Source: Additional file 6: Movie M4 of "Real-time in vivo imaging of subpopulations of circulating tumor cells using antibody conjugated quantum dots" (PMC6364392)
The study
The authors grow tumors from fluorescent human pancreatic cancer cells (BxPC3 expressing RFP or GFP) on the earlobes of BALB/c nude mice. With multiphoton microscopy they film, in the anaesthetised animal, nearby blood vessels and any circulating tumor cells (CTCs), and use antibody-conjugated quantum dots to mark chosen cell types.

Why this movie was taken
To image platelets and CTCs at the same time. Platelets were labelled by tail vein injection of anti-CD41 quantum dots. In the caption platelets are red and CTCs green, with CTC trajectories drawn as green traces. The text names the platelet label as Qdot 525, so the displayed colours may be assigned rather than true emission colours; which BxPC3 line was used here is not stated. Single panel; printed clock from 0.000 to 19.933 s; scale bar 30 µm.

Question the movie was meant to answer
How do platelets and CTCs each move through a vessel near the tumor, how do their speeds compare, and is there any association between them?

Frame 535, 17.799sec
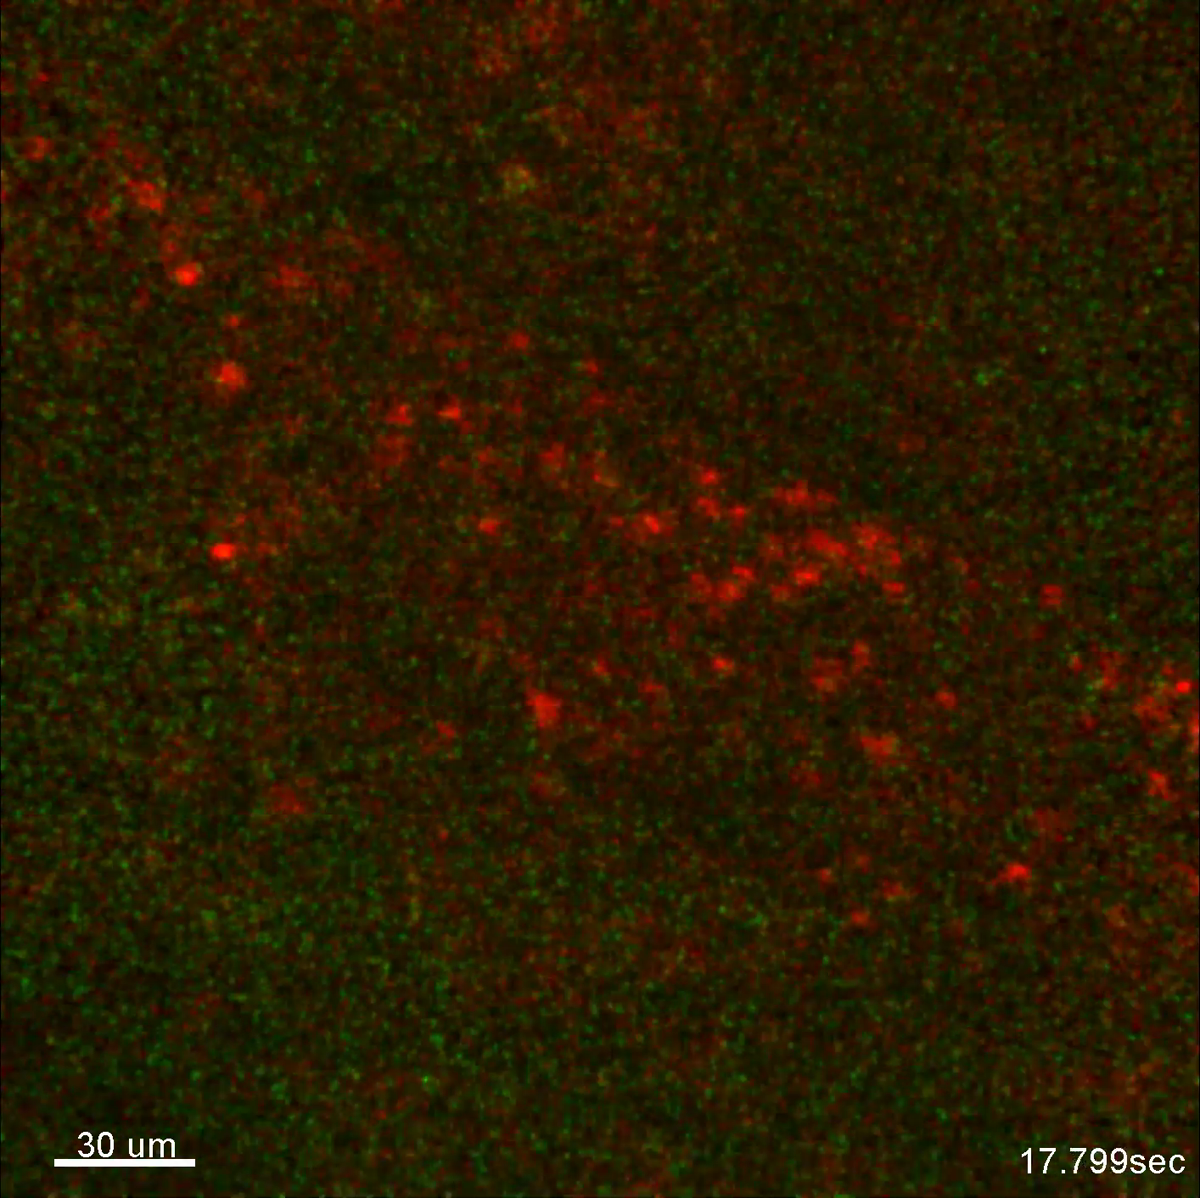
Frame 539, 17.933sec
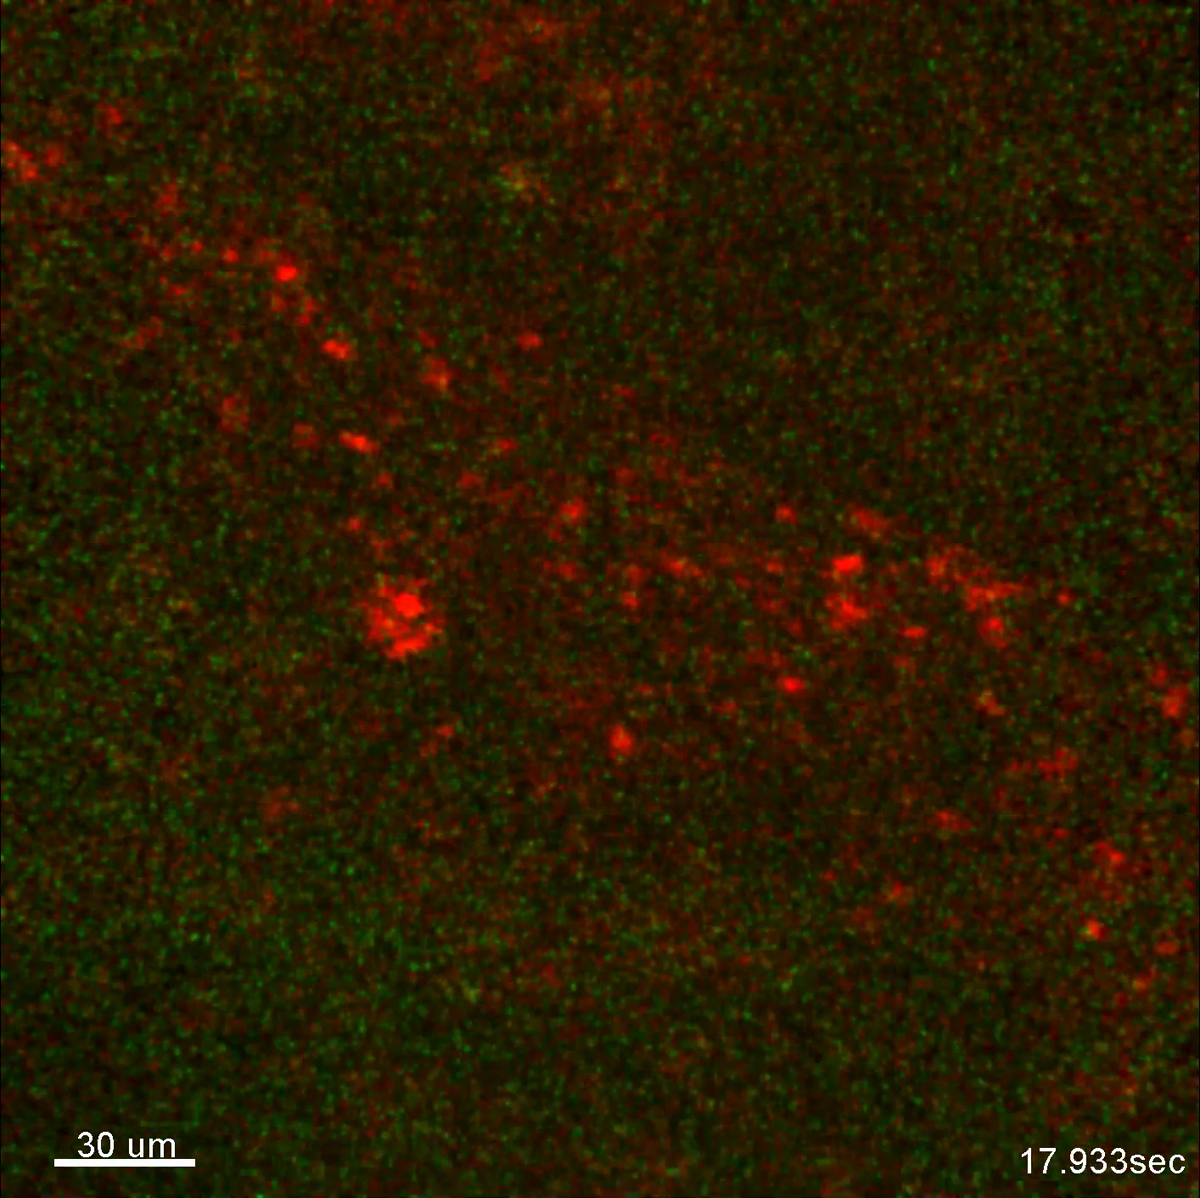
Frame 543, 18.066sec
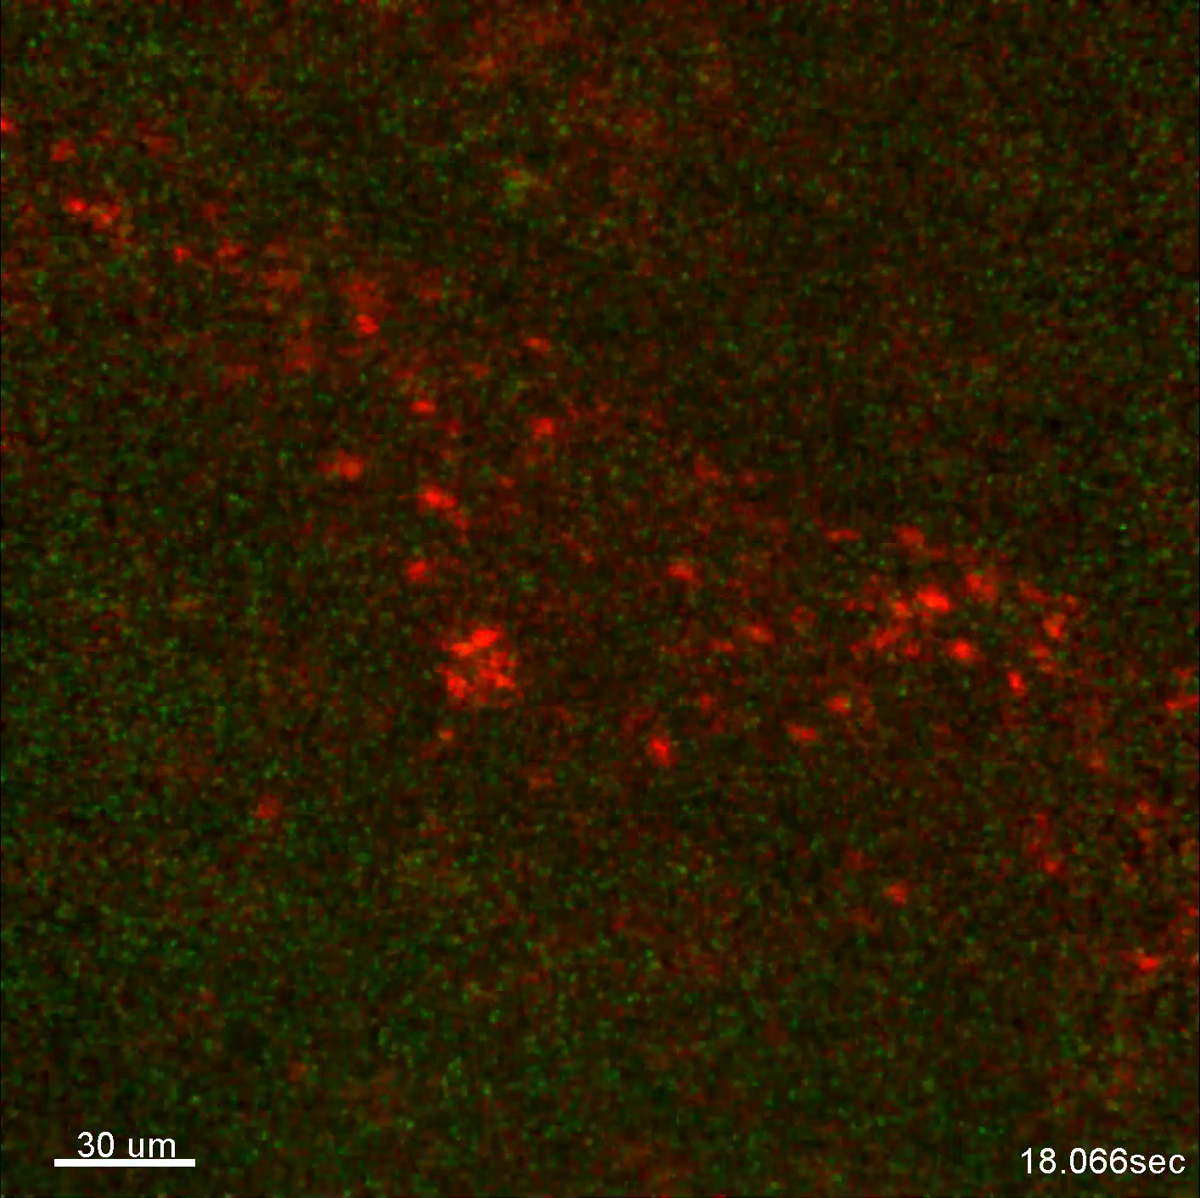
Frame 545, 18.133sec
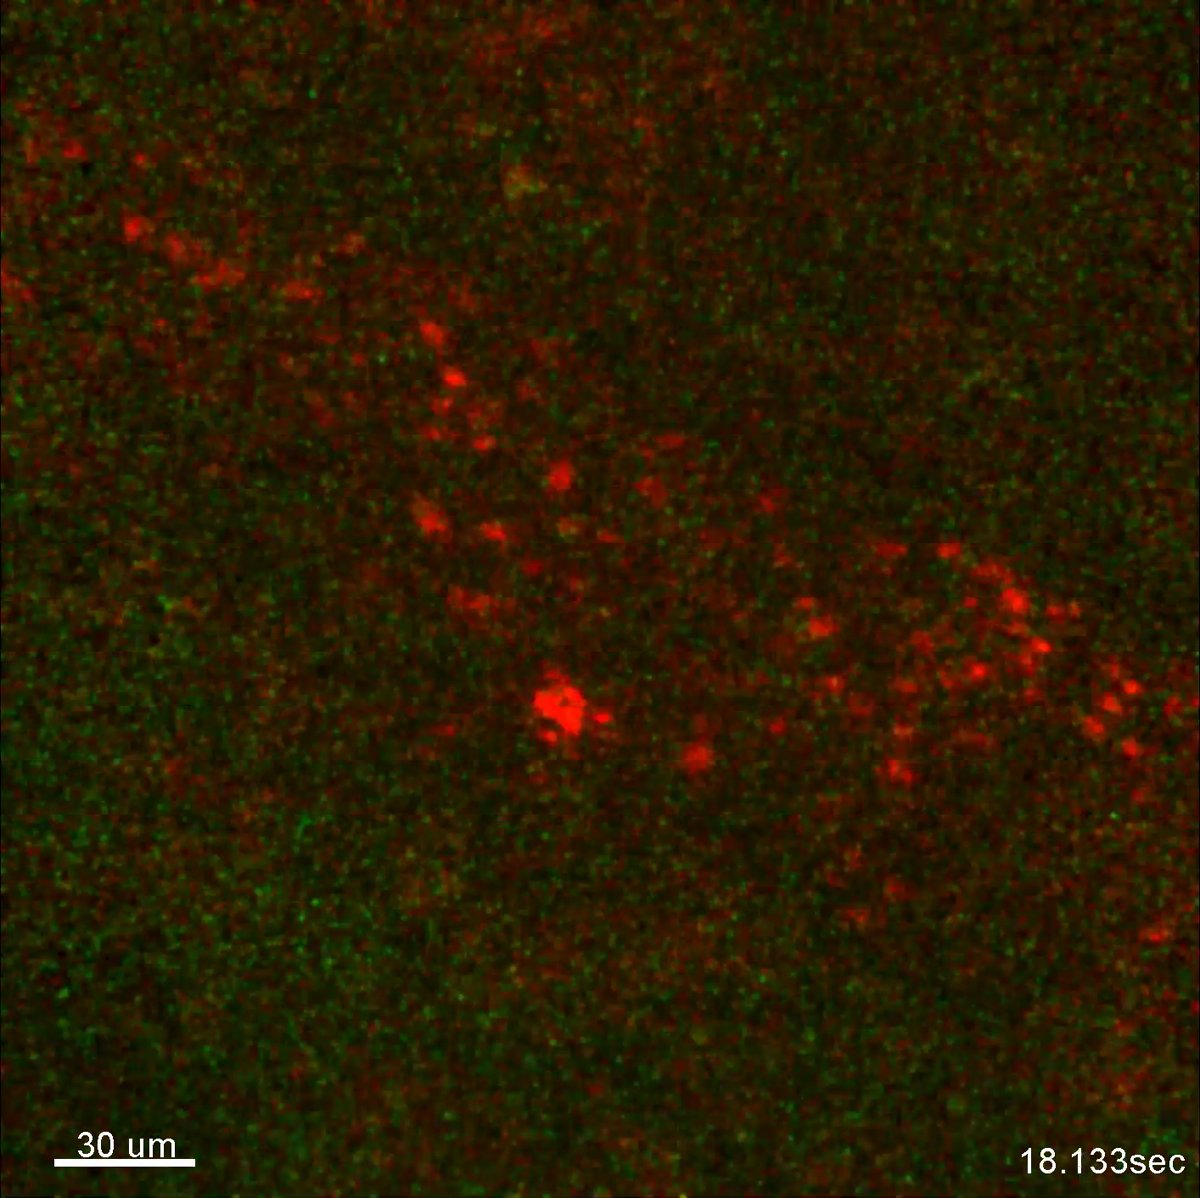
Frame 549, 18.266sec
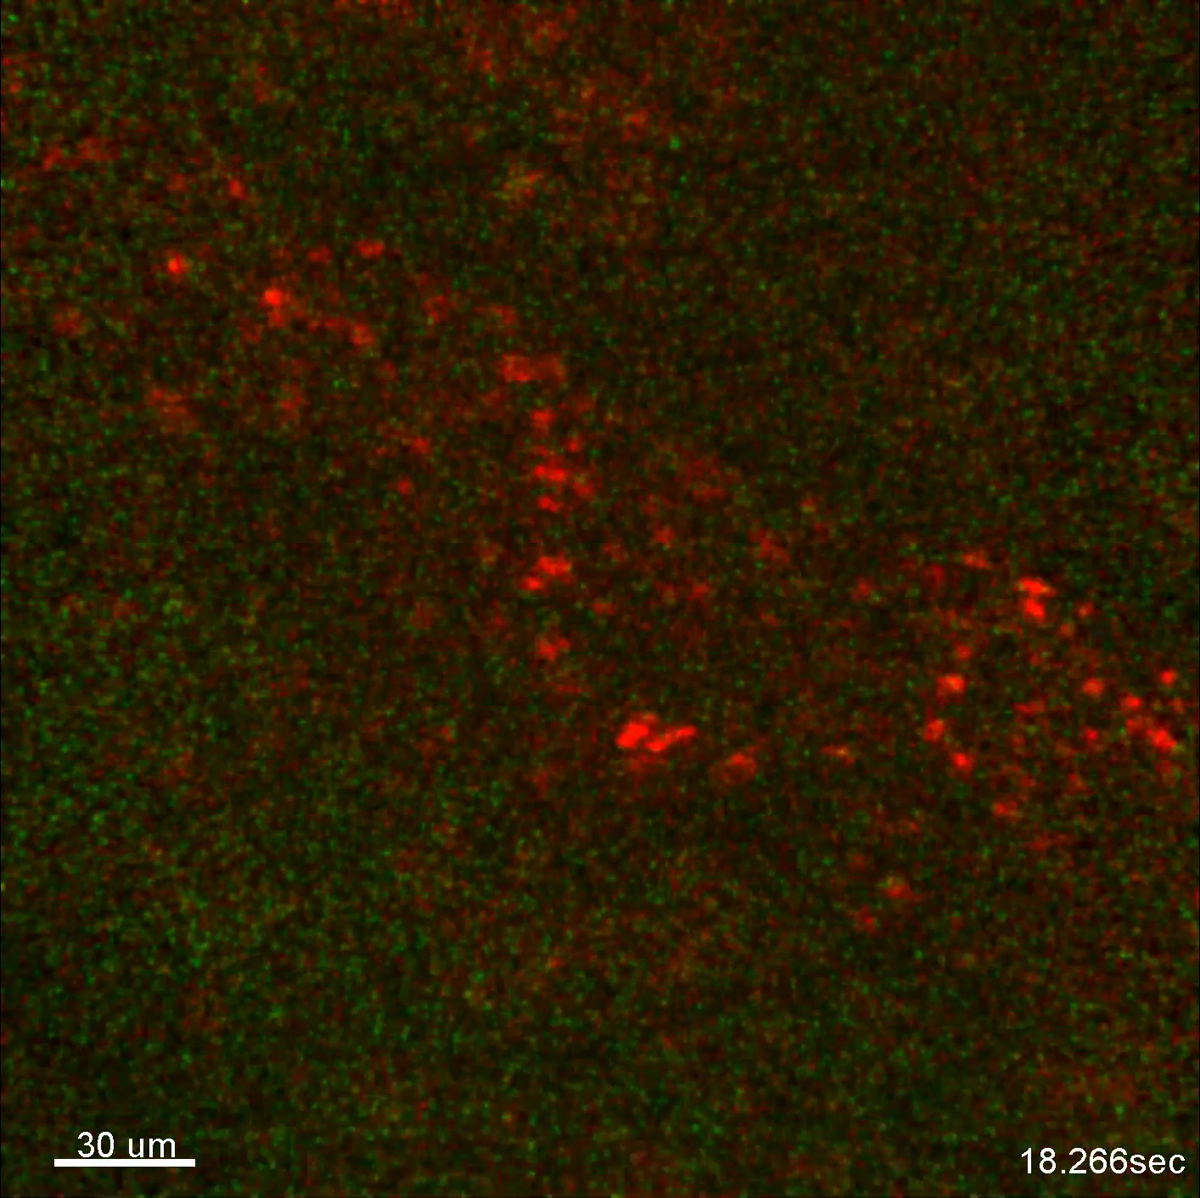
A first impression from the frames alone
A CD41-positive body about 16 µm wide alternates between spotted disc, ring, dense patch, bar and ring again. Seen: a spotted disc about 14-16 µm wide appears by 17.63 s, sharpens into a ring-like group by 17.93 s, looks compact at 18.13-18.20 s and two-lobed or bar-like at 18.27-18.33 s, then forms a broken ring with a dark centre at 18.67 s. It moves with the flow pulses. Established: CD41 marks platelets and megakaryocytes, and platelets can coat leukocytes or tumor cells. Inference: the return of the ring after an edge-on bar suits a cohesive tumbling disc or cup, or a large cell with patchy surface label, better than a loose cluster that merely disperses. It is close to the size expected of a tumor cell, yet no CTC mark or tumor-channel signal accompanies it. A circulating megakaryocyte or its large fragment, a platelet-coated leukocyte and a coated CTC with dim reporter all remain possible.

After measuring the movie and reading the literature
A platelet-marker clump looks broad, narrow, then broad
One clump carrying the platelet marker travels along a vessel near a tumour and appears broad, then narrow, then broad again once, which fits, but does not prove, a platelet clump or platelet-coated white cell turning over in the flow.

The case rests on one body and one change of shape. Three tests that would establish a tumbling object failed or were impossible. The spots inside it were not reliably conserved (5 of 22 frame pairs above the stream null); its total signal dropped by about a quarter; and it left before a second turn. So the outline change is shown, and turning is inferred.

What is seen is real. In 25 of 25 frames from 538 to 562 a body bearing the platelet marker is the brightest broad object in the field. It is a spotted disc with a dark centre in frame 540, then a compact patch, a bar, and a broken ring. Mean length by phase is 15.6-18.0 µm on the scale bar, while width goes from 14.3 to 9.8 and back to 14.2 µm, over about 0.6 s. The dimmer disc in 529-537 is probably the same body, but this is inferred.

A uniform sphere leaving focus should shrink in both directions, so this unequal change favours a flattened or unevenly coated body turning through a thin optical section. An aggregate that is squeezed and relaxes would look the same and would better explain the unstable spots. Chance neighbours are unlikely to stay together for so long. I first leaned on the platelet speed gradient to say so, but the body outruns the stream in 27 of 33 intervals, so it probably sits at another depth and the local shear is unknown.

Identity is untested. There is no tumour-channel signal above noise, but that channel was not shown able to detect a CTC. Size does not settle it: the bar implies a 257 µm field, Methods state 177 µm, and the smaller scale makes the body about 12 µm. A small aggregate or platelet-coated leukocyte is enough. A second CD41-bright body crosses earlier, with a dark centre in a few frames; only 1 of the 2 shows the clear sequence. None of the other 4 movies uses CD41.

The source paper's CD41 figure, S6, plots speeds only, and the passages read do not mention such bodies. Platelet-coated neutrophils and shed aggregates in flow are already described (PMC3176312). Anti-CD41 antibodies can disturb platelets and quantum dots can promote aggregation, so the label itself could be responsible. What remains new is one outline sequence. This is an ordinary kind of event, worth a nuclear, CD45 and isotype-dot repeat in three dimensions, no more.

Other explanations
MOTION. 1. Deforming aggregate, squeezed then relaxed: same outline change, and fits the unstable spots; not excluded, 20%. 2. Sphere or shell changing focal depth: a uniform one should shrink in both axes, while width changes more than length; an uneven label is not excluded, 12%. 3. Separate platelets: for, unstable spots and varying total; against, 25 of 25 frames as one bright body; 8%.
IDENTITY. 4. Quantum-dot/antibody clump or leukocyte taking up dots: no control; anti-CD41 can perturb platelets (PMC3176312); the 20 pmol dose is stated for CD24 dots, CD41 dose not found in passages read, below the 720 pmol at which PMC2599752 saw thrombosis; 12%. 5. Platelet-coated CTC with dim reporter: no green above noise, but detection of a real CTC in this channel was not calibrated, so absence is weak; 8%. 6. Megakaryocyte or fragment: 15% of circulating megakaryocytes in human lung are under 20 µm, and arterial numbers are markedly reduced (PMC9745136); 7%. Other 3%.

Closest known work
Nearest: PMC3176312 (opened): neutrophils coated with platelet aggregates circulate, and aggregates slough off into flow, in mouse liver after LPS (Fig. S6, Movies S7, S8; its text and legends read, movies not viewed). Same: large platelet-marker-positive bodies moving in living mice. Differs: liver, LPS, anti-CD49b, neutrophils co-labelled. Left as new: only one frame-by-frame outline sequence of one such body near a xenograft.
PMC4881933 (opened): label-free detection of platelet/leukocyte-rich emboli, more in tumour-bearing mice; no shapes in passages read.
PMC9745136 (opened): review of circulating megakaryocytes. PMC2599752 (opened): quantum dots enhance ADP-induced platelet aggregation in vitro and cause thrombosis at high dose. PMC10340574 (abstract only): megakaryocytes in blood of breast cancer patients. Three searches aimed at tumbling aggregates gave no direct match; this is a limited search.

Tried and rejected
Rigid spot pattern: 5 of 22 pairs above the null 90th percentile; not supported. Constant total signal: not constant. Rotation stepped by flow pulses: rho -0.26, p 0.22 for axis ratio; 0.36, p 0.08 for area; not supported. Wall rolling: rejected, body faster than stream in 27 of 33 intervals. CTC signal: none above noise, sensitivity not calibrated. Duplicate frames: none in 526-600. M3 as control: different label, few frames, frames 11 and 12 identical in measurement.

